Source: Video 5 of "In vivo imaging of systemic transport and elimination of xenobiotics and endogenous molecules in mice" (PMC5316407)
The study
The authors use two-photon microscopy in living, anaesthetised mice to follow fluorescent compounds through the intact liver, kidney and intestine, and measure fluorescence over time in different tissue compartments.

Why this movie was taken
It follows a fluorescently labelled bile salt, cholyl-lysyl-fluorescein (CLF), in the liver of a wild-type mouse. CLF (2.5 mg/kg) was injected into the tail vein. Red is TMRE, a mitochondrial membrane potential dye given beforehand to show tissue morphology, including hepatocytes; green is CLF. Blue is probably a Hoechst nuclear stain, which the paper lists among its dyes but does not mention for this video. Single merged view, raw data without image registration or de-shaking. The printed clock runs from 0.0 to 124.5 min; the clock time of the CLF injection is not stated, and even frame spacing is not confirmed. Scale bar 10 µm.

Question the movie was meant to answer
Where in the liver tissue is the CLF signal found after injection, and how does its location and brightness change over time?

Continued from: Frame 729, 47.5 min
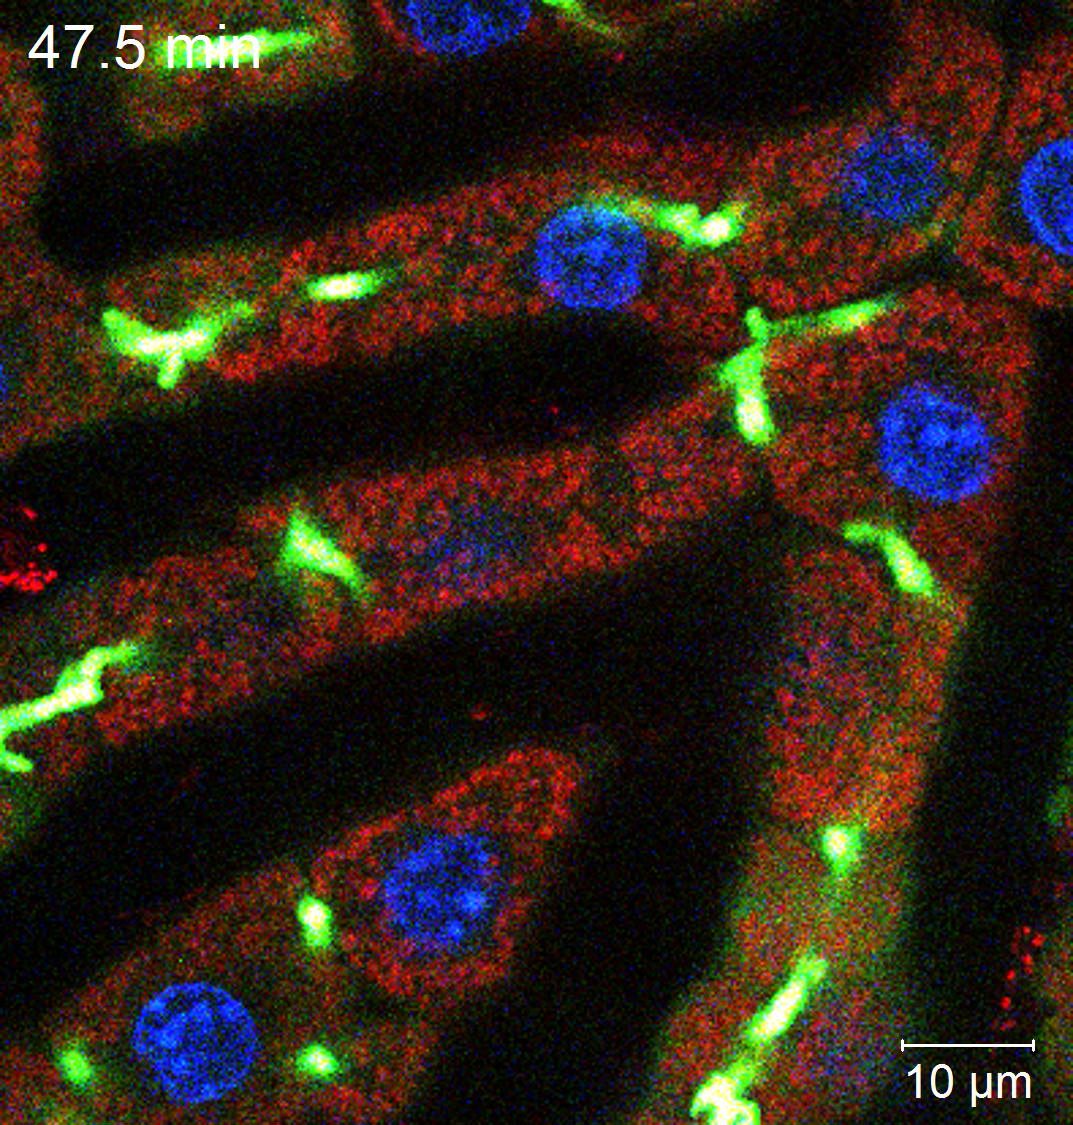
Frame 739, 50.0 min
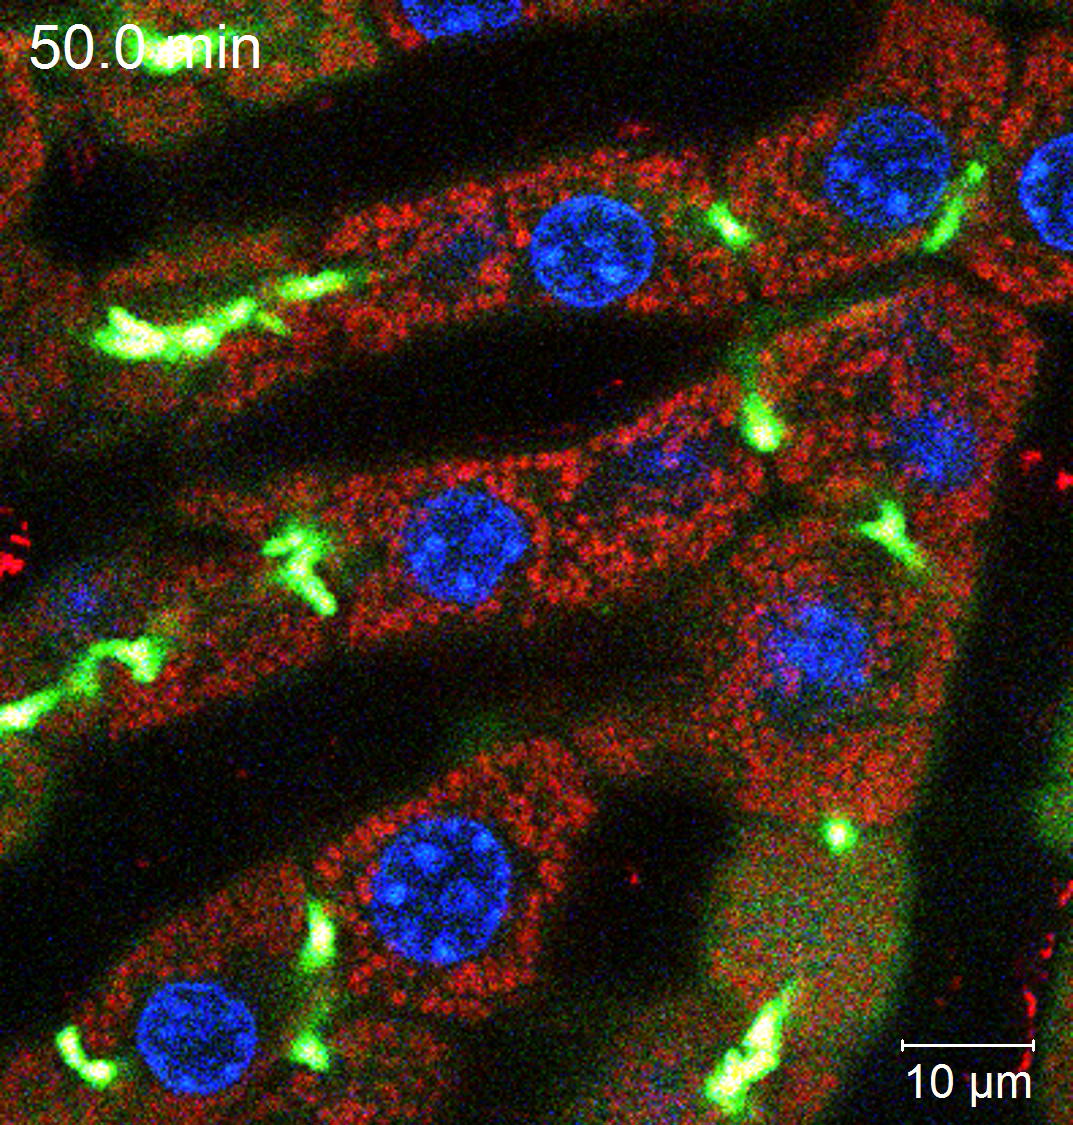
Hepatocytes remain in the same holding phase, keeping CLF in bile canaliculi without visible leak into the dark sinusoids. The plane shifts at 48.0 min, partly returns by 48.5–49.5 min, then moves further by 50.0 min. Nuclei enlarge in the middle plate and in the cell below the rounded hepatocyte as the latter's nucleus shrinks and the tube above it fades, so that fading does not show bile draining.

This depth exposes a canaliculus along the contact between the two upper-right hepatocytes and brings the two left segments of the upper plate almost end to end, further evidence of one network. A faint second Hoechst-positive, mitochondria-poor zone in the rounded hepatocyte suggests it may be binucleate, as many mouse hepatocytes are.

The pale hepatocyte still holds strong diffuse CLF, so its slow clearance persists. The TMRE-positive body in the left sinusoid stays but changes shape, favouring an adherent leukocyte, though a Kupffer cell remains possible. Hepatocyte mitochondria retain TMRE.

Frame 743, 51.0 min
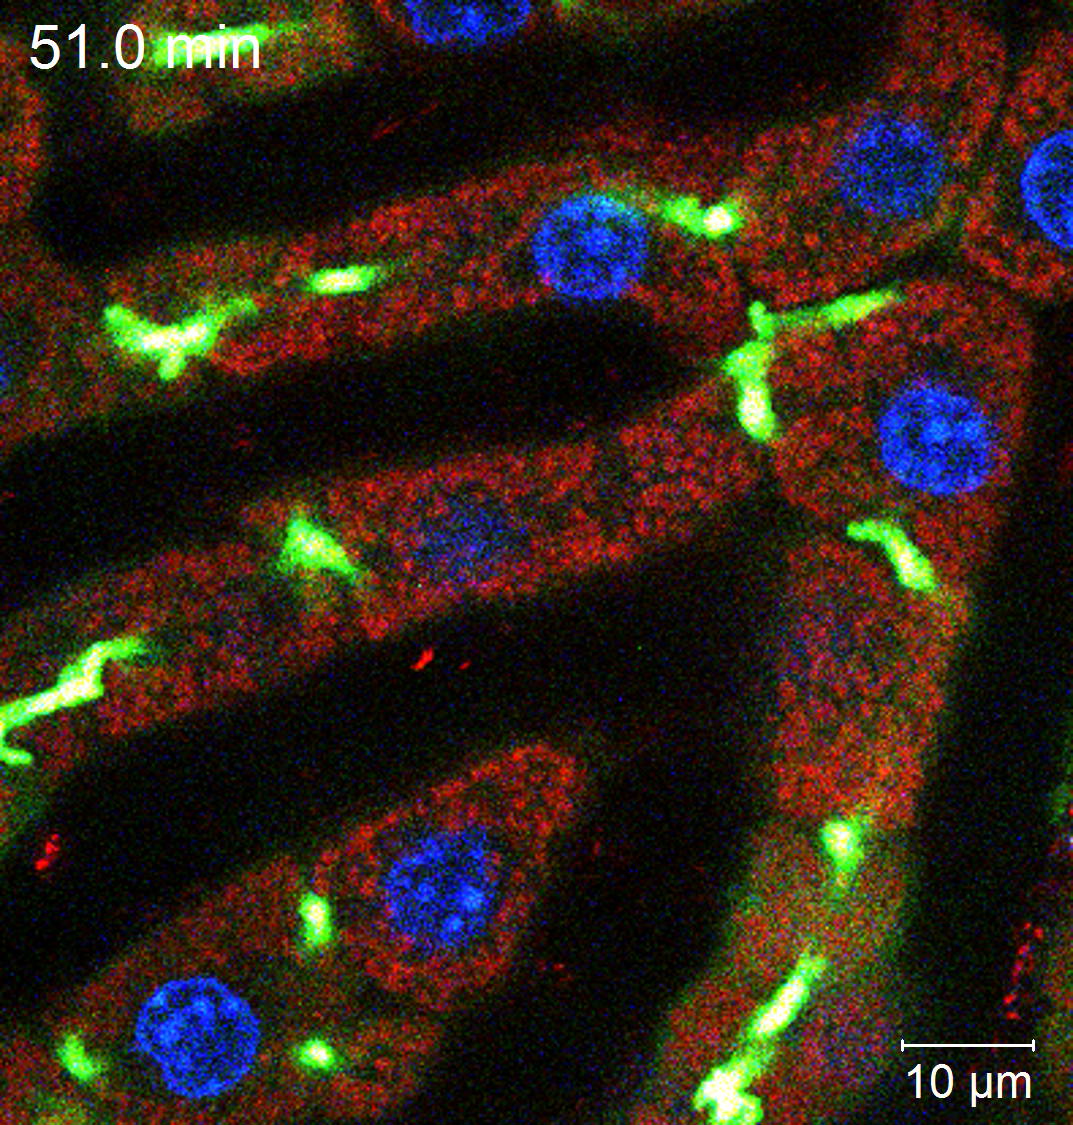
Hepatocytes remain in the holding phase, and this minute adds anatomy rather than a new transport step. The plane moves mostly by 50.5 min: the rounded hepatocyte's nucleus enlarges while those in the middle plate and in the cell below it fade. The tube along the rounded cell's upper border returns with this shift, joined to its vertical canaliculus, so its earlier fading was not drainage. The adjacent slit still carries no clear CLF, and the sinusoids stay dark, so no leak is visible.

The blood side also proves interconnected: hepatocyte material bridging the middle and lower plates disappears, and two sinusoidal spaces merge around the lower plate's tip.

The pale hepatocyte has by now lost about a fifth of its peak CLF, whereas most neighbours have lost a third to a half, so it is emptying late rather than not at all. Bright canaliculi touch both its ends, so its slow clearance probably reflects weaker export or stronger intracellular binding rather than missing bile access.

The TMRE-positive body in the left sinusoid is gone by about 50.5 min; a leukocyte may have detached, or the plane left it.

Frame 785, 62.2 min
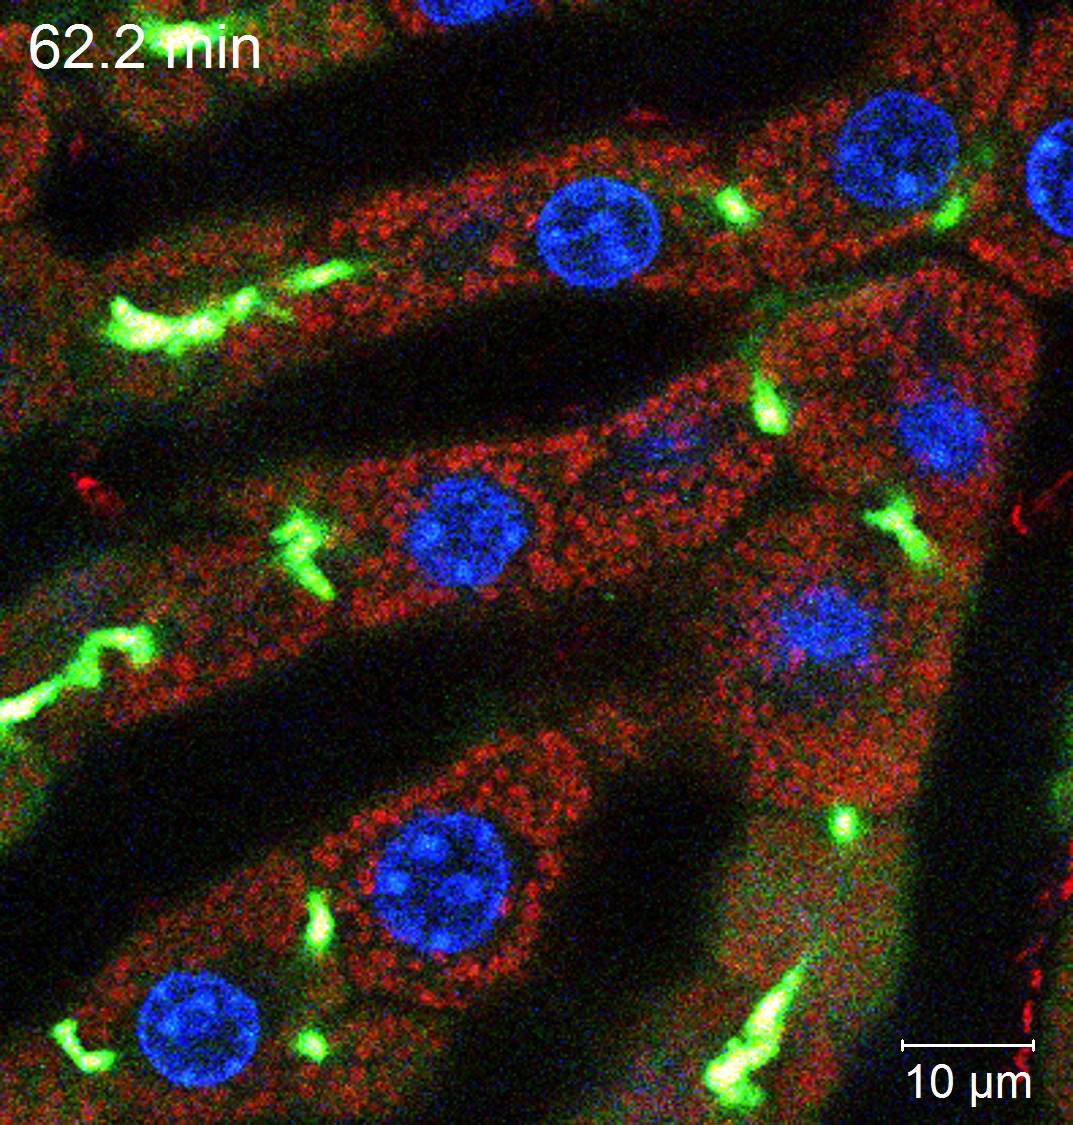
Hepatocytes remain close to the holding phase, with CLF still concentrated in the canaliculi and no new transport step visible. The plane shifts between 52.5 and 54.5 min, partly reverses at 58.0 min, then moves back by 62.2 min. The tube along the rounded hepatocyte's upper border fades, partly returns and fades again in step with the nuclei below it and in the middle plate, so bile drainage is not needed to explain it.

The 62.2 min plane almost exactly repeats that of 50.0 min, which allows a fair comparison. The network has the same layout, with the two left segments of the upper plate nearly continuous, and the bright lumen area is only about 7% smaller. The pale hepatocyte has lost about an eighth of its signal in those twelve minutes, so its emptying is real, though it still carries about twice the CLF of its neighbours. A faint second nuclear zone returns in the rounded hepatocyte, supporting a binucleate cell.

Neighbouring sinusoids and the slit show no clear return of dye. A chain of TMRE-positive dots stays fixed along the lower-right sinusoid wall, probably endothelial mitochondria, while others come and go, consistent with continued flow. Hepatocyte mitochondria retain TMRE.

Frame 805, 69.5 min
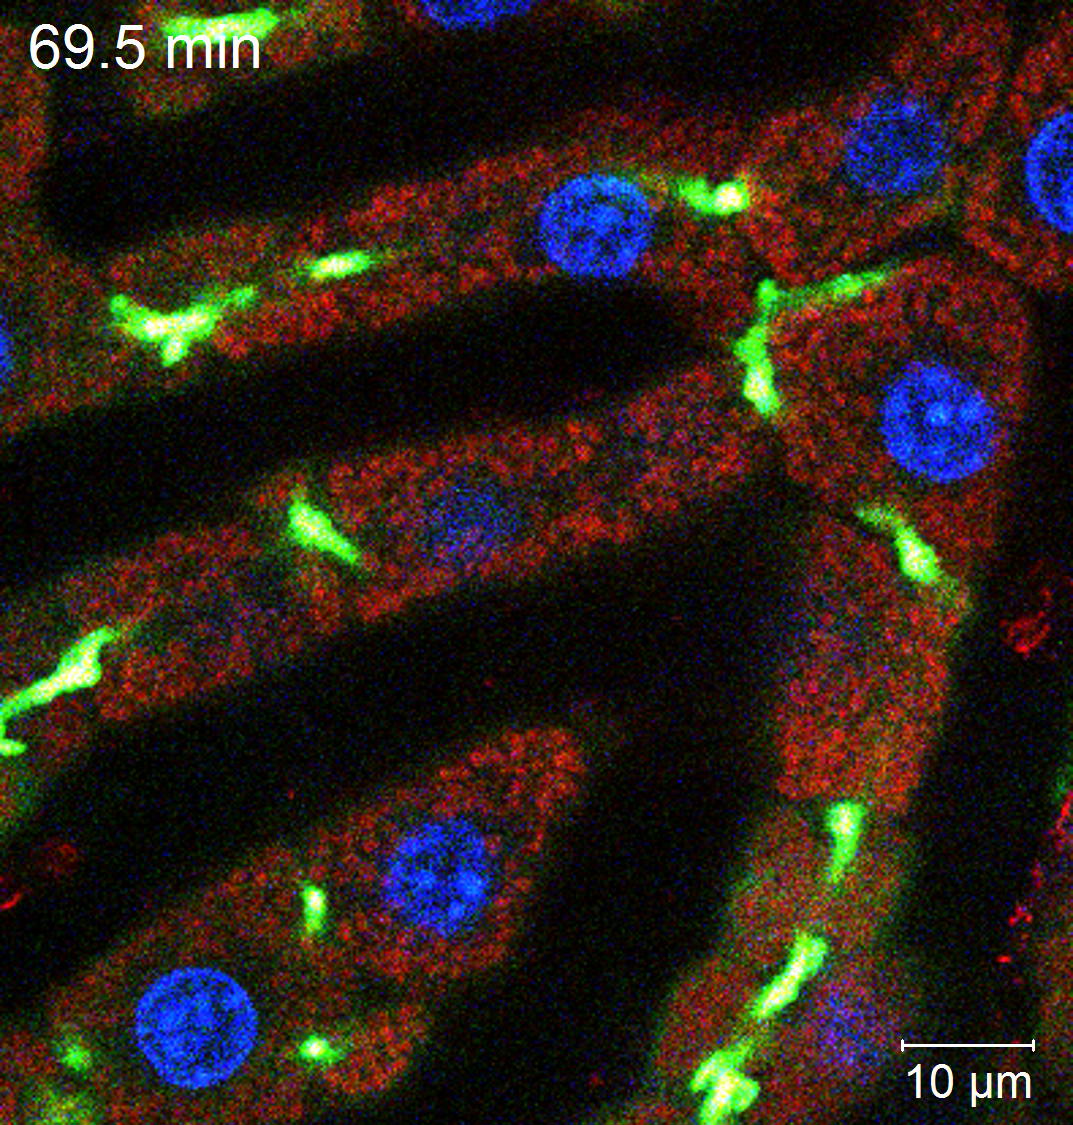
Hepatocytes keep CLF in bile canaliculi, with no new transport step visible and only a slight loss of signal. The plane shifts by 63.5 min, as nuclei enlarge in the rounded cell and shrink in the middle plate, and the tube along the rounded cell's upper border returns with it. Depth then stays fairly steady to 67.5 min, too short a window to show slow clearance by eye. Allowing for depth, lumens and the pale hepatocyte's cytoplasm each lose perhaps 7% over the interval. Compared with 45.0 min at a similar depth, the bright lumen area at 67.5 min is about an eighth smaller and the pale cell about a sixth dimmer, so both are now slowly clearing.

Another shift by 69.5 min lengthens the canaliculus at the pale cell's upper end toward the segments below, suggesting one channel along this cell.

Sinusoids still show no clear return of CLF. Granular TMRE-positive bodies, probably passing leukocytes, appear between the middle and lower plates at 66.8–68.5 min and in the right-hand sinusoid at 69.5 min, consistent with continuing flow. Hepatocyte mitochondria retain TMRE.

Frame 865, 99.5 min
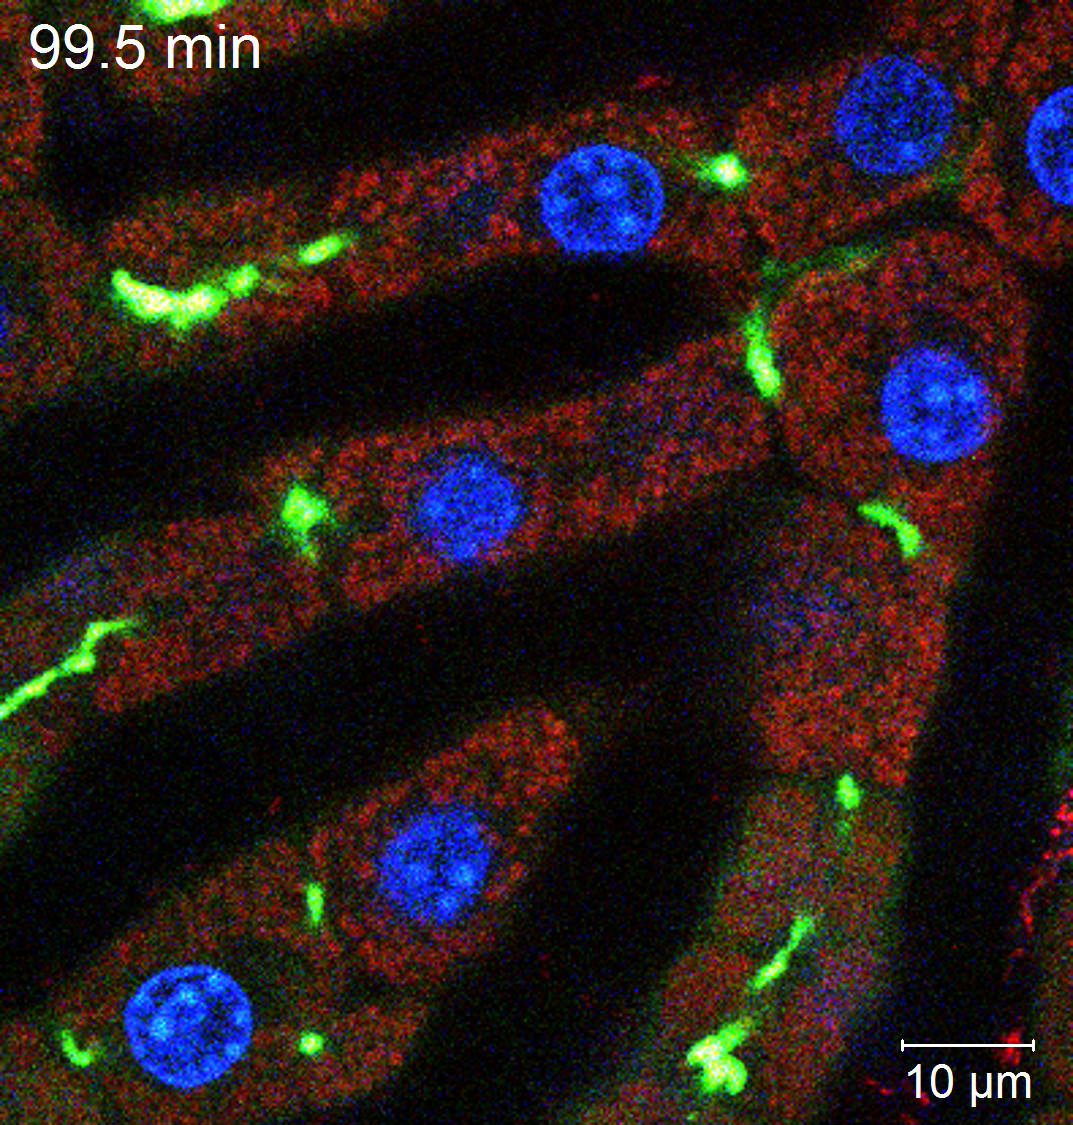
Hepatocytes keep most visible CLF in the canaliculi, but the network is now clearing. Depth, judged by the nuclei, stays close to its 69.5 min level at 74.5 min, shifts at 84.5 min and roughly returns by 89.5–94.5 min. At that matched depth, the bright lumen area is about a fifth smaller than 20–25 minutes earlier. Losses are uneven: lumens below the rounded hepatocyte and in the left and lower plates lose a third to more than half of their bright area, while the junction beside the rounded cell and the upper-plate lumens lose much less. Removal along the network therefore now exceeds export, probably because the cells have less left to supply. The fading tube at 99.5 min coincides with another shift, as the middle-plate nucleus enlarges, but the thinning of the other lumens persists when 99.5 min is compared with the similar plane at 40.0 min.

The pale hepatocyte gives up about 30% of its remaining signal over the interval, though it still holds roughly twice its neighbours' load. Sinusoids show no clear return of dye, so CLF is not visibly leaking back to blood. Transient TMRE-positive bodies suggest continued flow. Hepatocyte mitochondria retain TMRE.

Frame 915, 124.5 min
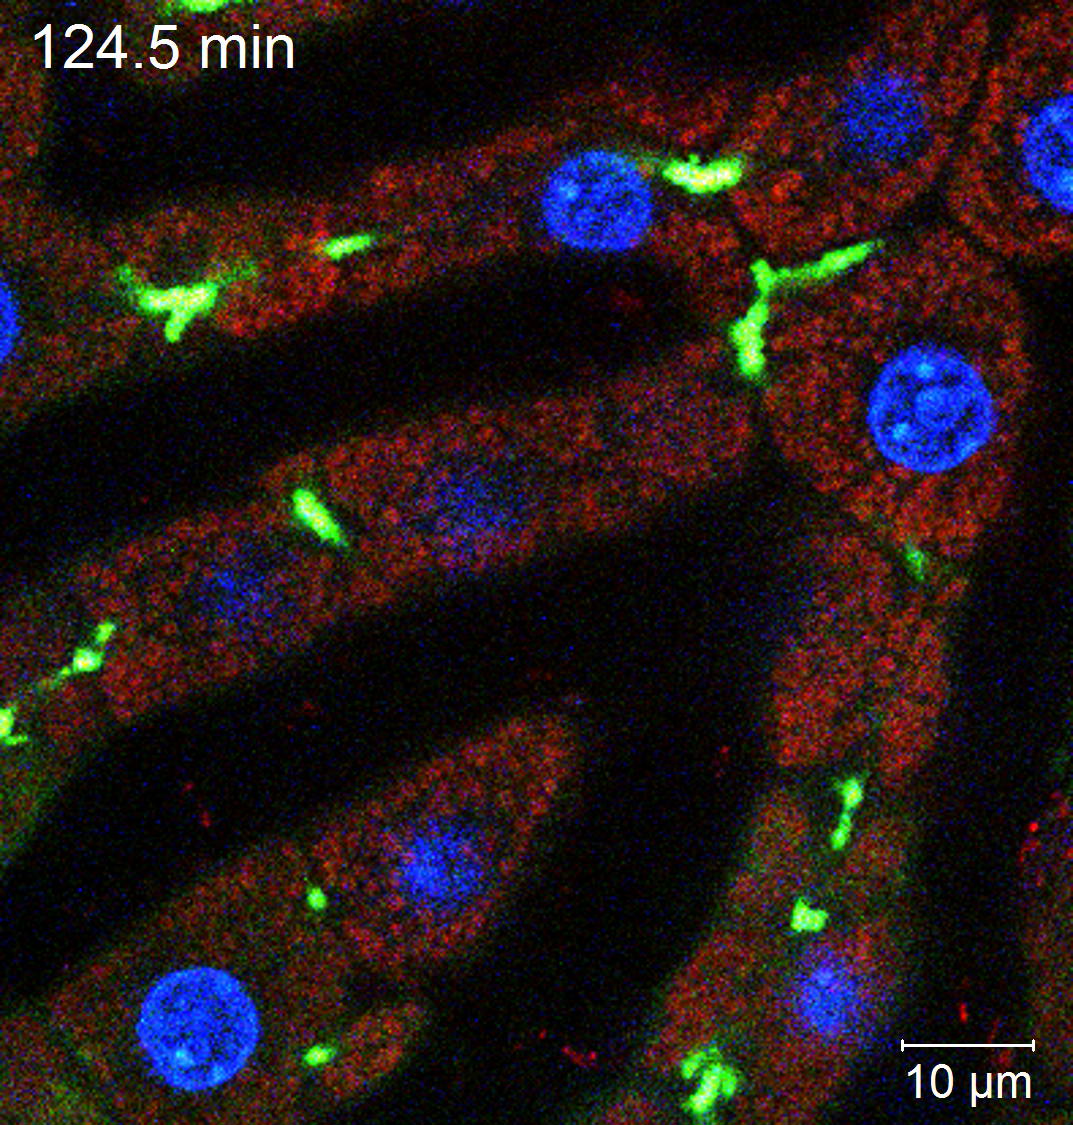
Hepatocytes end the recording with CLF still in their bile canaliculi but clearly less of it, and with no new transport step visible. The plane stays nearly steady from 99.5 to 107.5 min, and the lumens hardly change over those eight minutes. At 111.5 min nuclei shrink or fade in the middle and upper plates as the rounded cell's enlarges, and its upper-border tube returns strongly, joined to the vertical canaliculus, so that tube's fading at 99.5 min was depth. Clearance of the network nevertheless stands: the 111.5 min plane closely resembles that of 31.8 min, yet its bright lumen area is about 40% smaller. Allowing for depth, a further fifth goes between 99.5 and 124.5 min. Loss is uneven, small at the junction beside the rounded cell and large in the left and lower plates, although a slight tilt of the plane could exaggerate this.

The pale hepatocyte is at less than half of its peak signal, so it too has emptied, later than its neighbours.

Sinusoids and the slit show no clear return of CLF, so the canalicular seal appears intact. Transient TMRE-positive bodies suggest continuing flow. Hepatocyte mitochondria remain TMRE-positive after two hours, with about half their starting contrast. Overall, CLF passed from blood through cytoplasm to bile within about 12 minutes, kept filling the canaliculi until about 25–30 min, held level while export and removal roughly balanced, and then slowly cleared.

